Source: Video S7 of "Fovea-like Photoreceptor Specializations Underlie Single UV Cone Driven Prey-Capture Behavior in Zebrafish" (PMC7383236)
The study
The authors compare UV cones in different regions of the living larval zebrafish eye, looking at their anatomy, light responses, gene expression and synaptic output.

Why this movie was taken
To image glutamate release at single UV cone terminals by two-photon microscopy in immobilised larvae (6-8 days old). Horizontal cells, which receive cone output, express the glutamate sensor SFiGluSnFR (green, brighter when glutamate rises); UV cones express mCherry (magenta in the frames). Left: dorsal retina (D). Right: strike zone (SZ, the area temporalis). Top: scan fields, with a circle on one UV cone terminal each; bottom: the circled terminals magnified, in grey. The movie is the mean of 4 repeats of a noise stimulus in which red, green, blue and UV LEDs switch independently at 12.8 Hz. Coloured bars at right mark LED flashes; which position is UV is not labelled. A title card overlays the start. Printed clock 0 to 38.944 s; frame interval not stated for this movie. Scale bar 5 µm (top).

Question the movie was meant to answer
How does the glutamate signal at a UV cone terminal behave during the flickering light in each of the two regions?

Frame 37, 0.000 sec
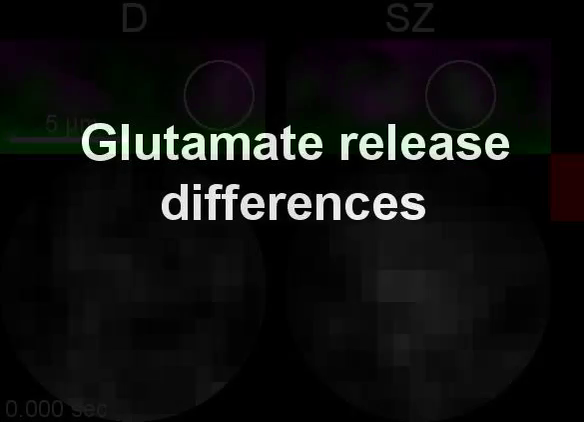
Each circled UV cone terminal is a synapse between a photoreceptor and the horizontal cell dendrites that push into its base. In darkness a cone stays depolarised, so calcium channels beside its synaptic ribbons keep vesicles fusing and glutamate flowing. Light closes the channels of the outer segment, the cone hyperpolarises and release falls; the end of light lets it recover. SFiGluSnFR on the horizontal cell membrane should therefore dim when the UV cone is driven by light and brighten when it is released from it, while mCherry marks which terminal is the UV cone's. Horizontal cells also feed back onto cones, so other wavelengths could shape the signal too. The LED noise, switching about every 78 ms, tests how far and how fast release follows light in dorsal retina and in the strike zone, which in larvae serves prey capture.

At time zero the sensor reports a faint, patchy signal at both synapses, with a somewhat brighter central patch at the strike-zone terminal. One LED is marked as on. The fading title dims everything, and sensor expression may differ between the two sites, so neither resting glutamate level nor a response can be judged yet; this is only a starting point.

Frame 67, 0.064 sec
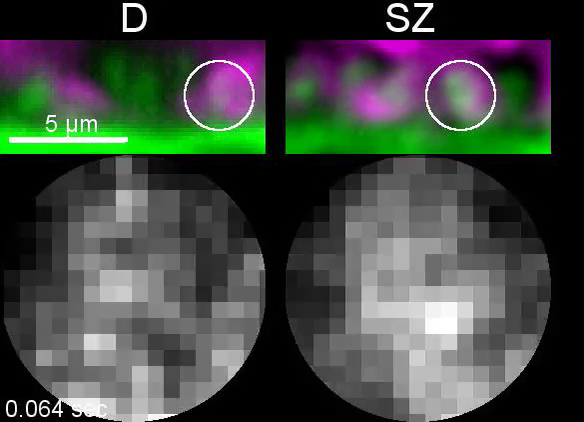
The synapse's layout is now clear: horizontal cell dendrites rise from the sensor-rich band below the cones and end at cone terminals. In the circled strike-zone terminal, SFiGluSnFR forms a compact core partly bordered by mCherry, as expected if dendrite tips fill the cavity of the UV cone pedicle. In the circled dorsal terminal mCherry dominates and the sensor is sparser. The unaccompanied sensor clusters between them are probably dendrites at other cone types.

Almost all the brightening since the last note is the title fading while the clock stood at zero. Once that is allowed for, the strike-zone core is already bright at time zero and no brighter at 64 ms, although its brightest spot has shifted. The dorsal terminal gains about a third, patchily, and so does the sensor band at its lower edge. All LEDs are now off, so high glutamate at both synapses fits cones in relief from light, but one noisy time point averaged over four repeats cannot show a response, and which LED is UV is not yet known.

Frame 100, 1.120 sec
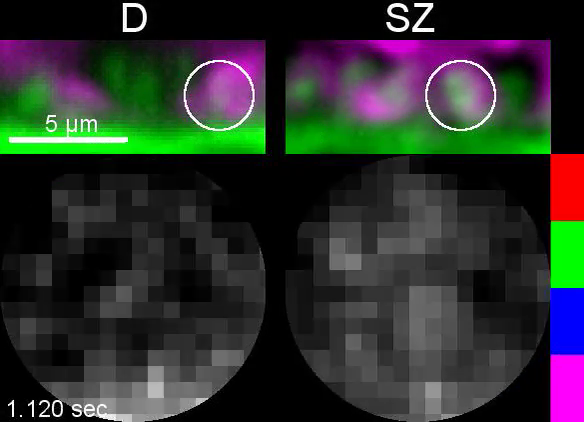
The strike-zone UV cone releases two brief bursts of glutamate here, while the dorsal cone shows nothing comparable. SFiGluSnFR dims at both synapses by 0.448 s, then at 0.544 s flares across the core of the strike-zone terminal, where the dendrite tips lie. It fades within about 0.2 s, and a second flare of nearly the same strength follows at 0.832 s and has largely gone by 0.928 s. Both cover many adjoining pixels, unlike the earlier flicker. The dorsal signal stays low and patchy, though its sparser sensor could hide a small response.

The lowest-marked LED is the best UV candidate. It is off at the three sampled moments before the first burst and the two before the second, and stays on from 0.832 s onward while release falls and remains low. Each burst is probably a rebound: calcium channels reopen as the cone depolarises after light, and ready vesicles fuse. That LED being marked on during both flares need not contradict this, because phototransduction delays suppression. Any horizontal cell contribution remains unresolved.

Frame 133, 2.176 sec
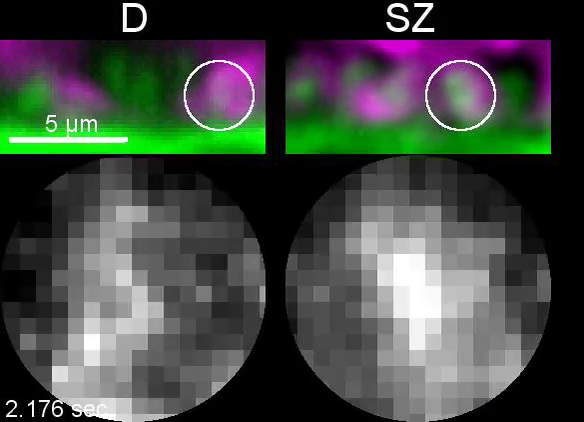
The strike-zone UV cone releases two more glutamate bursts, and at the second the dorsal cone clearly joins in. SFiGluSnFR dims at both synapses by 1.312 s, flares in the strike-zone core at 1.504 s with only a weak, patchy dorsal rise, and falls by 1.696 s. At 2.176 s the strike-zone core flares again while the dorsal sensor brightens along a continuous band. The dorsal sensor can therefore report release, so its weaker signal at earlier bursts is less likely to be mere insensitivity.

All LEDs are off at 2.176 s, which rules out LED light leaking into the detector and fits cones depolarising as light suppression lifts. Each strike-zone flare occupies the same core, as expected if ribbons there repeatedly empty a replenished vesicle pool. All four LEDs are on as the 1.504 s burst fades, so renewed suppression or vesicle depletion could end it. The dorsal cone perhaps needs longer relief from light, but the UV LED's timing between these moments is unknown.

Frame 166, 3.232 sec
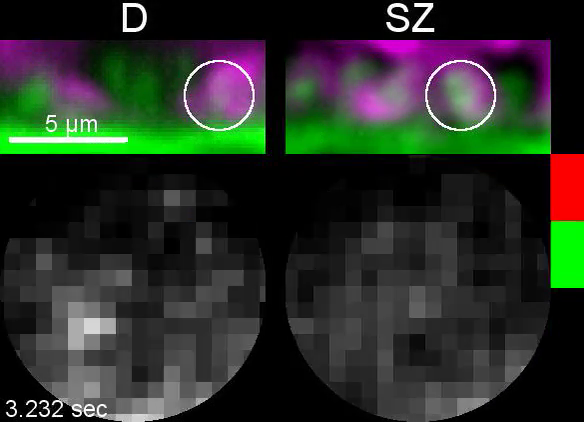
The strike-zone UV cone releases two strong bursts in close succession, and the dorsal cone joins moderately, at its fullest slightly later. The previous burst lasts until 2.272 s at both synapses, then SFiGluSnFR falls by 2.368 s and is low by 2.560 s. At 2.656 s the strike-zone core flares about as strongly as in its first burst, spreading toward the terminal's base. A jump within about 0.1 s fits vesicles fusing together as calcium channels reopen. The strike-zone signal dips at 2.752 s and flares again at 2.848 s, with its brightest patch shifted, then is quiet by 3.232 s.

The dorsal sensor rises at 2.656 s and peaks at 2.752 s, just as the strike-zone signal dips, but does not follow the second burst. The cones therefore share this release episode but differ in its timing, perhaps because their phototransduction or ribbons differ. The lowest-marked LED is on at 2.272 s, off from 2.368 s to 2.752 s and on again by 2.848 s, so release climbs about 0.3 s into the relief. Release is low at 2.560 s although that LED is off, so momentary LED state does not predict it.

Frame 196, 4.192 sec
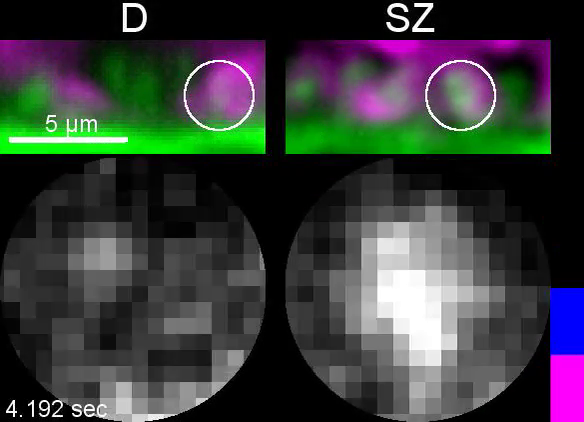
The strike-zone UV cone holds glutamate release low for most of a second, then releases one large burst that the dorsal cone does not match. From 3.232 s to 4.096 s SFiGluSnFR stays mostly dim at both synapses, with small rises in the strike zone between 3.520 s and 3.616 s, and a patchy dorsal one at 3.616 s. By 4.192 s it flares across the same core that lit in earlier bursts, within about 0.1 s of a low moment. Such a jump fits calcium channels reopening on ribbons that have vesicles ready; this movie shows neither calcium nor vesicles.

The lowest-marked LED is on from 3.808 s to 4.000 s, off at 4.096 s and on again at 4.192 s. The burst therefore follows a short relief from that light, as expected if it is UV and suppression lags it, and stray LED light cannot explain the flare. The dorsal terminal gains only a small patch. A relief this brief may be enough for the strike-zone cone but too short for the dorsal one.

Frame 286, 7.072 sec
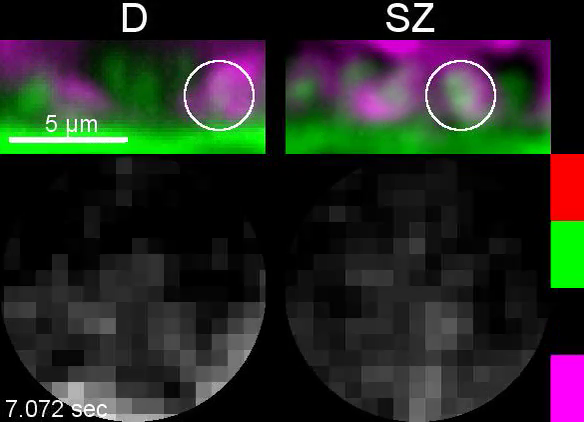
The strike-zone UV cone releases at least five glutamate bursts in this interval, and the dorsal cone joins some of them, most clearly the one near 5.6 s. SFiGluSnFR gives a moderate strike-zone flare at 4.768 s and then stays low until 5.440 s. At 5.536 s the strike-zone core flares strongly while the dorsal terminal rises only weakly; 0.1 s later a band lights in the dorsal terminal as the strike-zone signal begins to fall. Further strike-zone bursts follow at 5.824, 6.208 and 6.400 s, with modest dorsal rises at 5.824 s and just after the last.

The lowest-marked LED, the UV candidate, is on through 4.672-5.152 s and again from 6.688 s to 7.072 s, and release is low late in the first stretch and through the second, reaching its lowest at 7.072 s. It is off from 5.248 s to 5.536 s and from 6.016 s to 6.400 s, when the strongest release builds. The dorsal cone's largest share follows about 0.3 s of relief, which suggests that it needs longer than the strike-zone cone to recover.

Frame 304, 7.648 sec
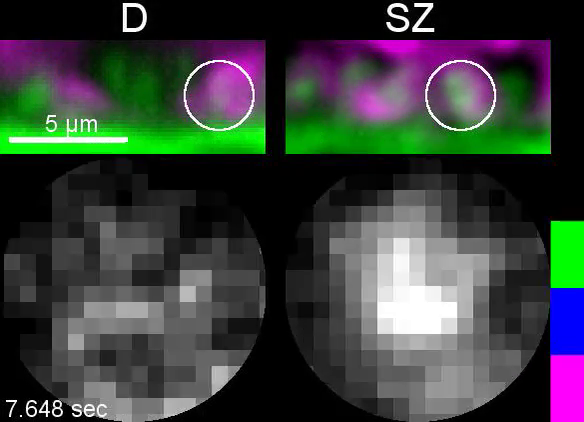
The strike-zone UV cone ends more than half a second of mostly low release with one of its strongest bursts, while the dorsal cone gives only a weak, patchy rise. SFiGluSnFR in the strike-zone core rises modestly at 7.264 s, falls back by 7.360 s and gains only slightly by 7.552 s, then flares within about 0.1 s at 7.648 s. This abrupt step fits a primed ribbon pool emptying together once calcium channels pass a threshold of opening, rather than release tracking light smoothly.

The LED pattern offers a clue. One LED is off at both 7.456 s and 7.552 s before the burst, and also off at 7.168 s, before the smaller rise. If it is the UV LED, longer relief would produce more release after a short delay. A second LED, off at 7.360 s and 7.456 s, would also fit with a longer delay. All four LEDs are on at 7.264 s without a comparable flare, arguing against light leakage.

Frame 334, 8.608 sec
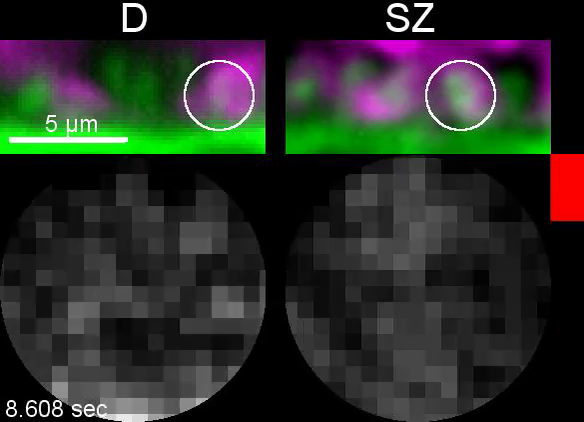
The strike-zone UV cone releases two more bursts soon after its large one, showing that its ribbons can supply another burst within about 0.3 s. SFiGluSnFR is low by 7.840 s, so glutamate clears quickly once release falls. The strike-zone core flares at 7.936 s, declines through 8.128 s and rises again at 8.320 s. Both flares are weaker than the 7.648 s burst, perhaps because fewer vesicles are ready or the relief from light is shorter. A long quiet period is therefore not required for a burst.

The dorsal cone joins both times. It lights two bright bands at 7.936 s, and at 8.224 s it brightens patchily over much of the terminal, just before the strike-zone signal regains its peak. The strike zone therefore does not always lead, although one bright dorsal spot at that moment may be noise. One LED is off at 7.840 s and from 8.032 s to 8.128 s, then on during or just before each flare, as expected for delayed rebound if it is the UV LED. It is off again at 8.608 s while release is low, so a burst soon after would support this.

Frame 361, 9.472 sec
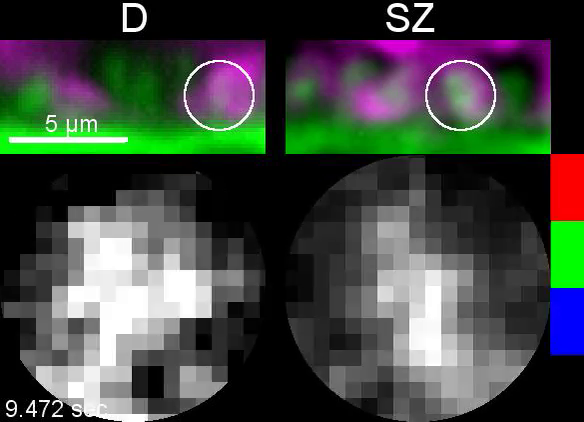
The dorsal UV cone now gives its strongest glutamate release so far, and it reaches its peak after the strike-zone cone has fired for about 0.2 s. A first, modest rise at both synapses at 8.704-8.800 s is the burst anticipated after the relief at 8.608 s. It fades by 8.992 s, and release is still low at 9.184 s. SFiGluSnFR then flares in the strike-zone core at 9.280 s and stays high, while the dorsal terminal holds a weaker, diffuse rise through 9.376 s. At 9.472 s most of the dorsal terminal lights up, and the strike-zone signal is concentrated in its core.

The lowest-marked LED is on from 8.704 s to 8.992 s, as release falls, then off from 9.088 s to 9.472 s, making it the best UV candidate. Both cones begin to recover together within the sampling, but the strike-zone cone reaches high release at once whereas the dorsal cone needs longer relief. Its earlier weak responses cannot be explained by an insensitive sensor, although brightness cannot be compared directly between sites.

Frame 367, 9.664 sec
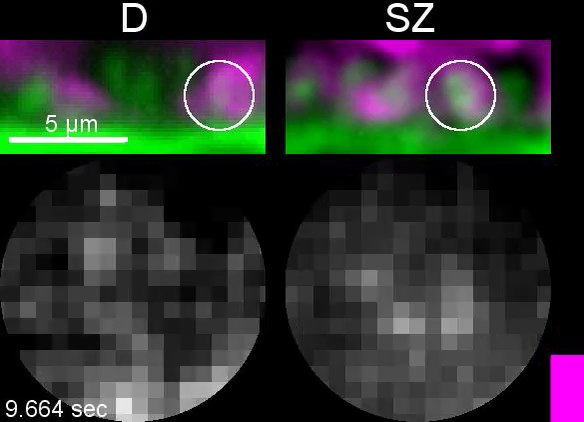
Both UV cones cut back glutamate release together, and the LED sequence points to renewed UV light as the cause. At 9.472 s, when both synapses were bright, every LED except the UV candidate was on. By 9.568 s the candidate is on and SFiGluSnFR is falling, leaving a patchy strike-zone core and a still bright but narrower dorsal band. By 9.664 s the candidate alone is on, and only weak patches remain in both terminals.

UV light would close outer-segment channels, hyperpolarise the cone and shut the calcium channels at its ribbons, while uptake and diffusion clear the glutamate. Because release lags light, the LEDs lit at one moment do not show what drove the release seen then, so this sequence alone cannot tell how weakly the other wavelengths act. Vesicle depletion could still contribute, especially in the strike zone, which began firing earlier. The signal persisting at the dorsal terminal's lower edge probably comes from the adjoining horizontal cell band.

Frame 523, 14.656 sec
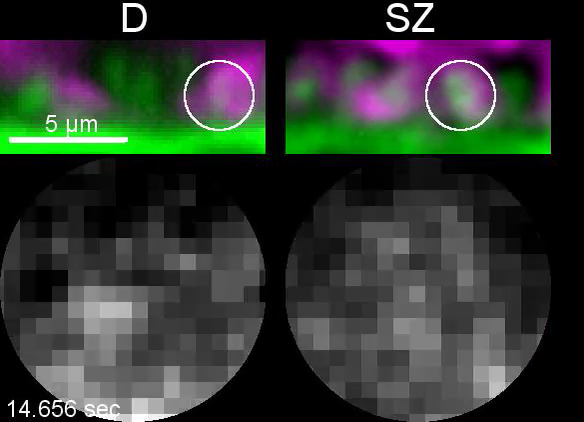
The strike-zone UV cone releases a run of strong bursts over the first three seconds, falls nearly silent for two, and then bursts again just before the end. SFiGluSnFR flares in its core at 9.952, 10.432, 11.008, 11.584, 12.064 and 12.448 s. The dorsal cone joins at 9.952, 11.008 and 11.584 s, weakly near 12.0 s, and hardly at 10.432 s or 12.448 s. The UV candidate was off at two successive samples before each of the three clear joint bursts, but at only one before the two that the dorsal cone missed. This fits a strike-zone cone that recovers after a short relief from UV and a dorsal cone that needs roughly 0.2 s.

From about 12.8 s to 14.4 s neither cone bursts, and the UV candidate is on at most samples, as expected if UV holds the cones hyperpolarised. The release resumes at 14.560 s, with a strong strike-zone flare and a moderate dorsal rise after only a brief UV gap. At 14.656 s, with all LEDs off, both signals are already declining, so this moment shows the end of a burst.

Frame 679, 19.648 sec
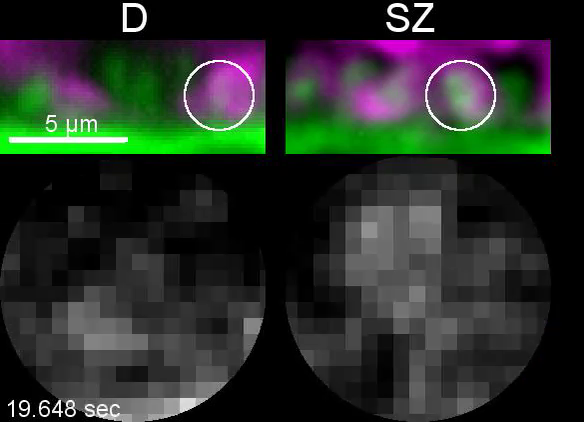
Both UV cones release glutamate repeatedly, and the dorsal cone follows most of the strike-zone bursts. SFiGluSnFR flares in the strike-zone terminal at 15.616, 16.192, 16.864, 17.248, 17.728, 18.016, 18.400 and 18.688 s. The dorsal terminal brightens clearly at 15.616 s, strongly at 16.864, 17.248, 17.728 and 18.016 s, and less at 16.192 s and 18.400 s. At 18.688 s it contributes little. Between bursts both signals fall within 0.1-0.3 s, as at 16.960 s and 17.632 s.

The lowest LED marker, probably UV by its order, is off at two or more successive samples before each of the joint bursts and at only one before 18.688 s, when the strike zone fires almost alone. It is often marked on at the peak itself, so release follows the preceding light after a delay. From about 19.168 s to 19.456 s that LED is on at every sample and both synapses become quiet, reaching their lowest at 19.552 s. With all LEDs off at 19.648 s, release is only beginning to recover.

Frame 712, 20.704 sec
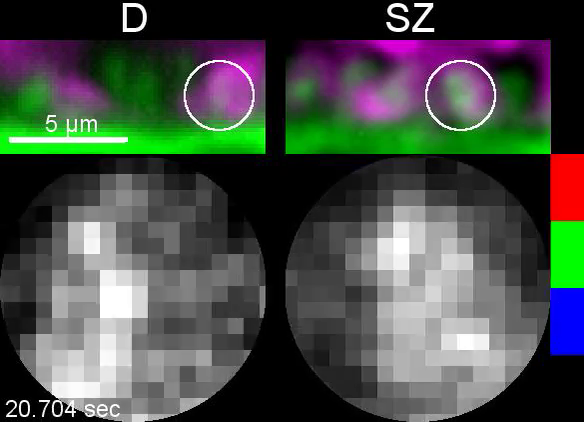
Both UV cones release glutamate in two waves about 0.7 s apart, and in each the strike-zone cone starts first. After a modest rise at 19.744 s, SFiGluSnFR flares in the strike-zone core at 19.936 s while the dorsal terminal is still dark; by 20.032 s the strike-zone signal is broader and a dorsal patch has lit up. The lowest LED, the UV candidate, is off at 19.840 s and 19.936 s and on from 20.032 s to 20.224 s, and both signals fall by 20.128 s. They are still fairly low at 20.320 s although it is off again. This order fits UV suppression and recovery that each lag the light.

By 20.512 s the strike-zone core is rising while the dorsal terminal is quiet. At 20.704 s the strike-zone signal extends from core to base and a continuous dorsal band lights strongly, with the other three LEDs on. The UV candidate has been off since 20.512 s. The dorsal cone probably needs longer relief from UV, and the strong second wave suggests that enough vesicles remained or were replenished.

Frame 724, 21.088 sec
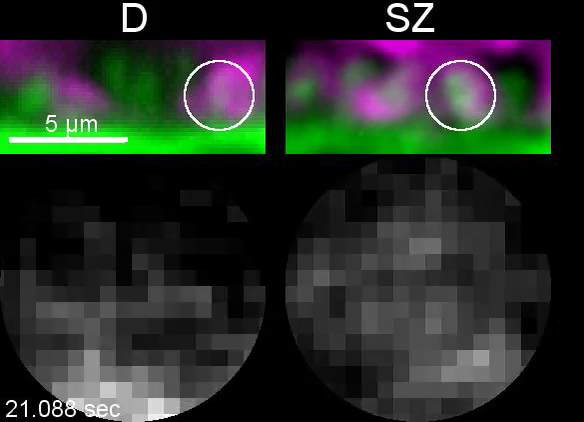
The strike-zone UV cone follows its broad burst with a second, more intense one about 0.2 s later, while the dorsal cone gives only a weaker echo. By 20.800 s SFiGluSnFR has dropped at both synapses, leaving a moderate strike-zone core and a small dorsal patch. At 20.896 s the strike-zone signal flares from core to base, but only a narrow dorsal band brightens. Some primed vesicles must therefore have remained or been rapidly replaced on the strike-zone ribbons. The intervening dip is unexplained: the UV candidate is off at 20.704 s and 20.800 s, though a flash between them could be missed.

That LED is on at 20.896 s and 20.992 s, and both signals have fallen to a low level by 21.088 s, although all LEDs are then off. This fits delayed UV suppression, perhaps with depletion. LED leakage cannot readily explain a flare confined to the terminal. The remaining signal along both lower edges probably belongs to the adjoining horizontal cell band.

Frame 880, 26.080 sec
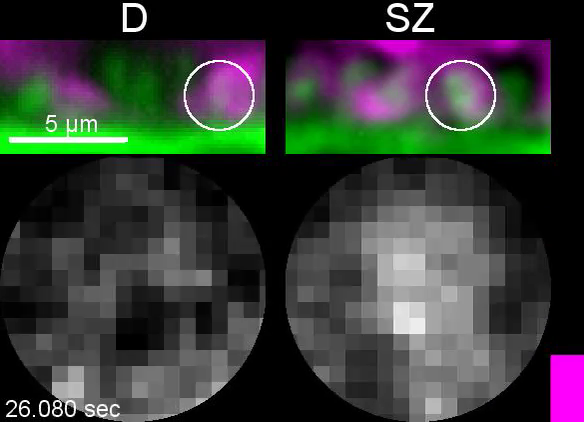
The strike-zone UV cone releases glutamate in several bursts, and the dorsal cone joins strongly in the largest of them and once leads. SFiGluSnFR flares in the strike zone at 21.376, 23.488, 24.544 and 26.080 s, with smaller rises at 21.952 s and 23.968 s. At 24.544 s the strike-zone core is already bright while the dorsal signal is only moderate; 0.1 s later the dorsal terminal lights over much of its width. At 21.856 s the order differs: a dorsal band brightens strongly while the strike-zone signal is only moderate and still rising. A weaker dorsal rise at 25.600 s has no strike-zone burst beside it. Strike-zone priority is therefore a tendency, not a rule.

The UV candidate was off shortly before each of these releases and on during most of the deepest lull, 22.144-22.432 s, when both synapses reach very low levels. That it is marked on at some peaks, such as 21.952 s and 26.080 s, reflects delayed suppression: the cone is still answering the preceding dark period. Low release while LEDs are on also argues against LED leakage.

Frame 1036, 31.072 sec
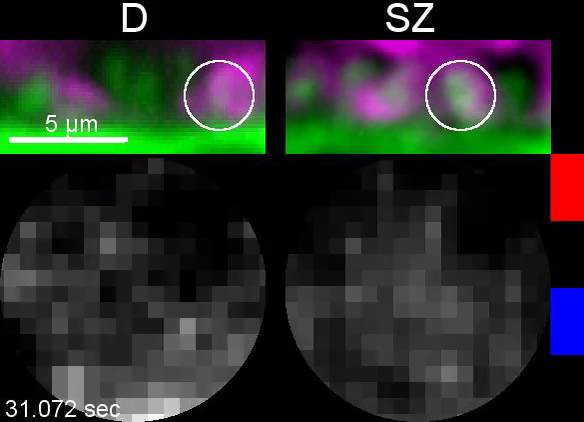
Both UV cones release glutamate in many bursts here, and the dorsal cone joins most of them. SFiGluSnFR lights much of both terminals at 26.944-27.040 s. At 27.712-27.808 s the strike-zone core flares while the dorsal terminal barely responds. At 28.096 s the dorsal rise is moderate, and from 28.384 s to 28.576 s both stay bright, with the dorsal peak at 28.480 s. Further joint bursts follow at 28.864 s and 29.728 s, and at 30.592 s the strike zone fires with the dorsal peak 0.1 s later. The strike-zone signal does not decline steadily across these episodes, so its vesicle supply keeps pace.

The UV candidate is off at two or more successive samples before every one of these bursts. The longer releases coincide with its longer off periods, as near 28.4 s. Both synapses are quiet from 29.152 s to 29.440 s, when it is on throughout. A last strike-zone release at 30.880 s ends as the candidate comes on at 30.880-30.976 s, and by 31.072 s release is low although it is off again, since recovery lags the light.

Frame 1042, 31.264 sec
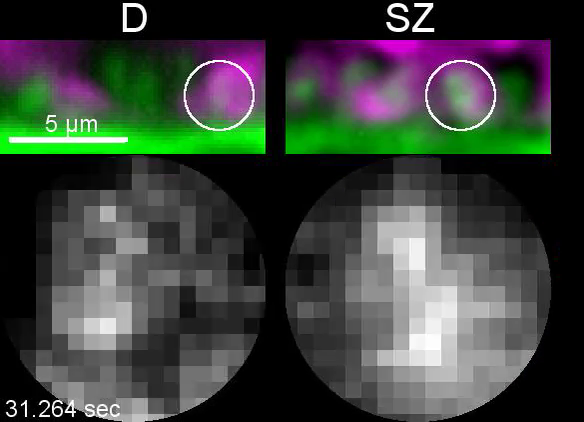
The strike-zone UV cone starts a large burst of glutamate release, and the dorsal cone follows about 0.1 s later. SFiGluSnFR jumps in the strike-zone core by 31.168 s while the dorsal terminal is still only patchy. By 31.264 s the strike-zone signal is stronger and extends through most of the terminal, and a dorsal band has lit up in turn. The spread may mean that more release sites have joined or that glutamate is diffusing among the dendrite tips.

The UV candidate is off at all three moments, and every LED is off at the peak, so this is release recovering in the absence of UV, not light leakage. The same relief recruits the strike zone first, as at 9.4 s and 20.5 s, consistent with faster phototransduction recovery or a lower release threshold there. The burst also makes vesicle depletion a less likely cause of the silence at 31.072 s; suppression that had not yet lifted fits better.

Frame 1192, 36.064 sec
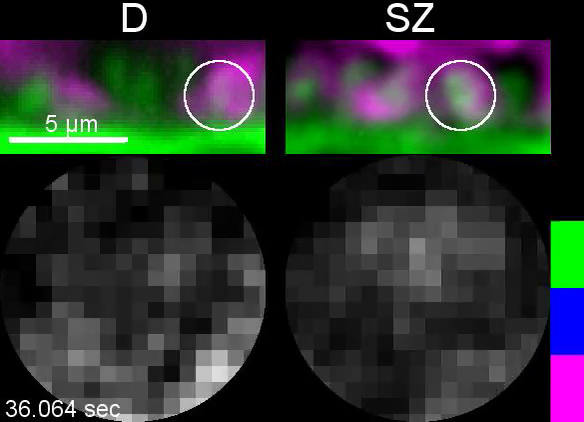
The strike-zone UV cone releases glutamate in both short bursts and longer stretches, and the dorsal cone shares fully in only some. The burst at 31.264 s continues at both synapses until 31.456 s. At 31.840 s the dorsal terminal brightens with little strike-zone response. From 32.512 s to 32.800 s the reverse holds: SFiGluSnFR stays high in the strike zone, while the dorsal signal is nearly flat. Release is then mostly low until about 33.9 s.

The most informative stretch is 34.048-34.432 s, when the UV candidate is off at every sample. Strike-zone release stays moderately high throughout, and the dorsal cone bursts strongly twice, at 34.048 s and 34.336 s. A cone kept in relief from UV therefore goes on releasing for at least 0.4 s, so depletion alone does not end each burst. All LEDs are off at 34.240 s and 34.432 s, which excludes leakage. Strike-zone bursts at 34.816, 35.392 and 35.680 s have little dorsal echo, although the candidate was off at one or two successive samples before the last two. The candidate is on at most samples as both synapses fall quiet by 36.064 s.

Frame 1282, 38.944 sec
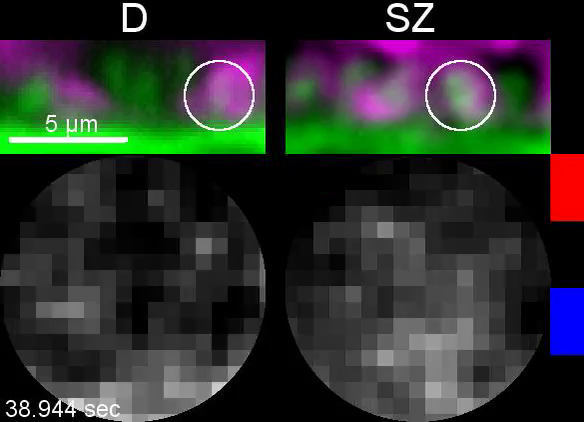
Both UV cones keep releasing glutamate in bursts almost to the end of the movie. SFiGluSnFR brightens in both terminals at 36.352 s. At 36.832 s the strike-zone core flares with only a small dorsal rise, and at 37.120 s the strike zone gives one of its strongest late bursts while the dorsal terminal also lights up. At 38.176 s the dorsal band is bright while the strike-zone rise is moderate and still growing, reaching its peak at 38.272 s. Each follows two or more successive samples with the UV candidate off. From 37.312 s to 37.696 s that LED mostly stays on, and both synapses fall to a low level. The last moments are quiet, with only a weak strike-zone rise toward the base at 38.944 s, where neighbouring dendrites may contribute.

Over the whole movie both cones release after relief from the same LED and fall silent after it returns. The strike-zone cone responds more often and usually slightly earlier, whereas the dorsal cone joins less reliably and favours longer relief. With one terminal per region and unequal sensor expression, that cannot establish a regional rule.

